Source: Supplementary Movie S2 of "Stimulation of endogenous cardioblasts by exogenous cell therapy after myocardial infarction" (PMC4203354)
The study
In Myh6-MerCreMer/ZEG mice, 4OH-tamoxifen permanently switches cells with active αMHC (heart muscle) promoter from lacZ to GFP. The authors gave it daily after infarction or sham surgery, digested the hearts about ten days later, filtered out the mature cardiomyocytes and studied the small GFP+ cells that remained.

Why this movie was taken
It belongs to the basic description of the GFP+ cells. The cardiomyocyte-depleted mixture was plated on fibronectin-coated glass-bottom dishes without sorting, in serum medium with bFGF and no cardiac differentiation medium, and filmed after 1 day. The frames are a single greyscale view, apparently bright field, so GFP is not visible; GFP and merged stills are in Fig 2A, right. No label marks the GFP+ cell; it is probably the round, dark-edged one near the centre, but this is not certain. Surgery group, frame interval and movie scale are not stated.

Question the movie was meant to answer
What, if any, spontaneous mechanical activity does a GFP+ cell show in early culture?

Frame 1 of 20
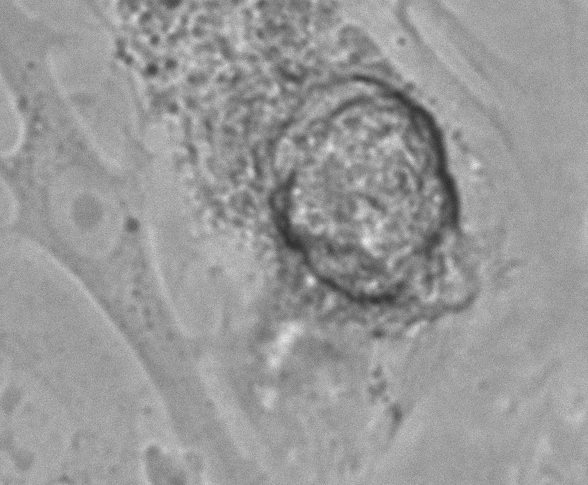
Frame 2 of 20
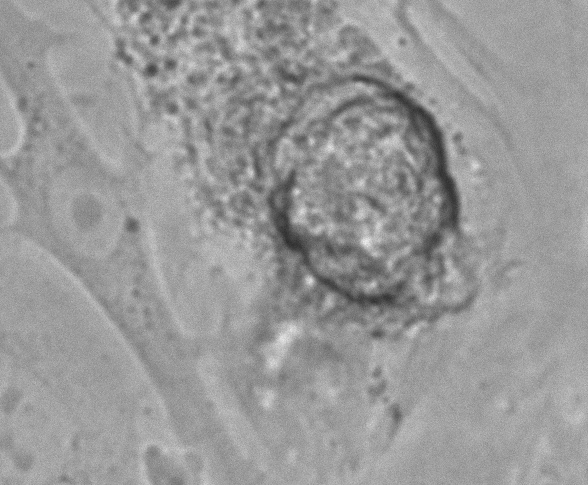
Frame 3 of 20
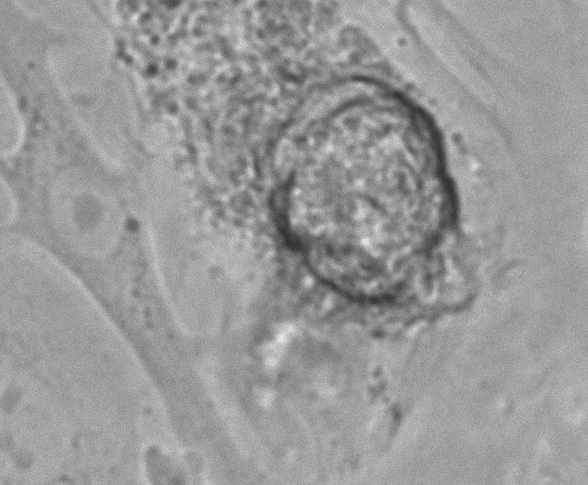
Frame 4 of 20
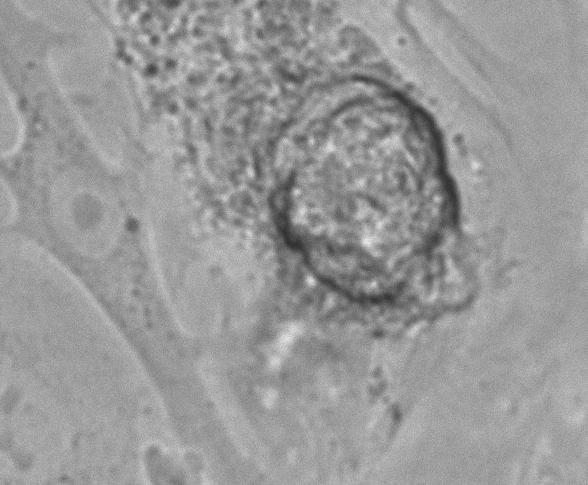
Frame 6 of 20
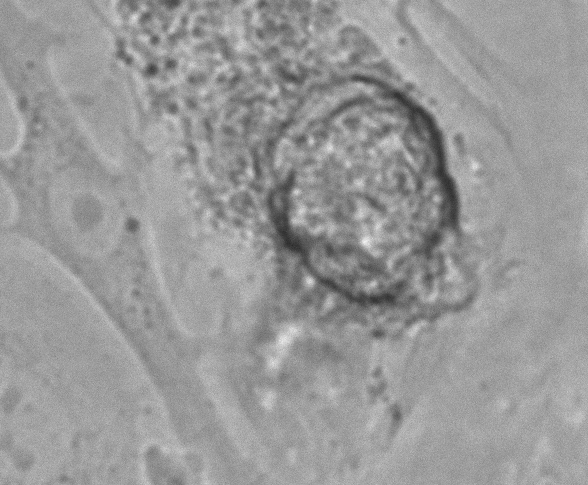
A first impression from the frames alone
The largest movement is outside the thick round body, so the motor may lie in a foot or in another cell underneath. Seen (notes): the patch moves about 1% of the cell's width while the lower body follows by a quarter to a half as much. Inference: a passive sheet pulled by the body should normally move no more than the body edge attached to it. The gradient therefore points to force arising in the thin layer and dragging the round cell. The layer could be a spread foot of the same cell or a different contractile cell below it. If it is a different cell, the movement would be assigned to the wrong GFP identity. A tilt of the round cell with a lever effect remains possible.

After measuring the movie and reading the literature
Largest motion also appears in a separate speck
The biggest movement in this film of a round GFP+ heart cell is in blurry material below it, but one of four separate specks, about 20 micrometres away, moves almost in step with that material, so the large movement cannot by itself show where a contracting motor lies.

The first reader saw the largest movement below the round cell and inferred a motor there, in a foot or another cell. The movement is real. Between frames 3 and 4 the bright patch moves 3.7 px, the lower body 0.7 px and the body top 0.3 px, while attached neighbours stay within 0.13 px. The method recovers a known shift.

The inference is weakened by what the same material does elsewhere. It wanders about 0.6 px even when the body is quiet, against 0.05-0.10 px for attached cells. A separate speck about 230 px away, roughly 20 um by the Fig 2A scale bar, makes nearly the same steps: r = 0.92, and 0.85 over the 11 steps that touch no body event. Correcting for picking the best of four specks leaves p below 0.0001. But only this 1 of 4 specks follows closely, and the specks do not move with one another. I therefore do not claim that everything loose sways. Two boxes between speck and foot show no shared motion, so an obvious bridge is absent, yet a hidden strand remains possible. Flow and vibration were not measured.

The body has 4 events in 20 frames. In 2 of the 4 it moves more than the lower foot; against the bright patch this is clear in only 1 of 4, frame 9, because in frame 6 patch and body move equally. After the speck's share is removed, the body still moves in frames 6 and 9 but not clearly in 3 and 14. Frame 3 also counts partly against me: the patch moved about twice what speck and body predict, so a contraction may add to the sway there.

The force centre was not found. The upper body in S2 widens slightly instead of shortening, whereas the same fit finds shortening inside the GFP+ cell of S1, where no larger moving appendage is seen. That is 0 repeats in 1 independent movie.

Fig 2A shows green on the body and none visible on the patch, but Supp Fig 6 shows that a thin rim of a GFP+ cell can look unlabelled, so identity stays open. The paper counts beating cells (7 of 66) and I found no motion map.

That high displacement need not mark a contraction centre is known from cardiomyocyte cultures (PMC5583397). What remains is a caution for this movie: the observation stands, the motor reading is not supported, and a separate speck is a useful internal control.

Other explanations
1) Contractile foot of the same cell drags the body (about 13%). For: frame 3 excess; foot fields of frames 3 and 14 correlate 0.94; patch matches body in frame 6. Against: the foot follows a separate speck; frame 9 reverses the direction. Slow elastic lag could hide some of this.
2) Different contractile cell underneath (about 5%). For: no visible green on the patch. Against: as in 1; attached neighbours static; thin margins of a GFP+ cell can also look unlabelled (Supp Fig 6).
3) Beating body, or a hidden strand, moves foot and speck together (about 22%). For: shared frames 3 and 14; only one speck follows. Against: foot and speck agree in steps without body events (r 0.85), and boxes 1-2 between them do not move.
4) Drift, codec or focus artefact: rejected.

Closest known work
Nearest: PMC5583397 (opened), optical flow of iPSC-cardiomyocyte cultures: contraction centres often do not coincide with high displacement, and layers move passively. Same principle. Different: confluent sheets with elastic coupling; here one round cell beside loose material. Left as new: only a caution about this one movie.
PMC9313223 (opened): beating atypical cardiomyocytes from the myocyte-removed adult mouse heart pull attached membranes of other cells. Same kind of preparation; there the beating cell is the puller, and no GFP lineage label.
PMC5161327 (opened): adult rat myocytes round up on days 1-2 and extend pseudopodia from about day 3; foot motion not measured.
PMC4203354 (opened): source paper.
PMC5264617 (not opened): atypical cardiomyocytes in human heart.

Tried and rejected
Drift, codec, focus. The mpegs as second recordings: same frames. My own wider claim that all loose material sways: rejected, 1 of 4 specks. My claim that the whole foot is still when the body moves: narrowed, since the patch moves in frame 6. Time lag between foot and speck: strongest at zero (0.92; -0.31 and -0.62 at one frame). Strain to find a contraction centre: inconclusive in S2, clear shortening in S1 (-0.75%, -0.57%; SD 0.04-0.07).

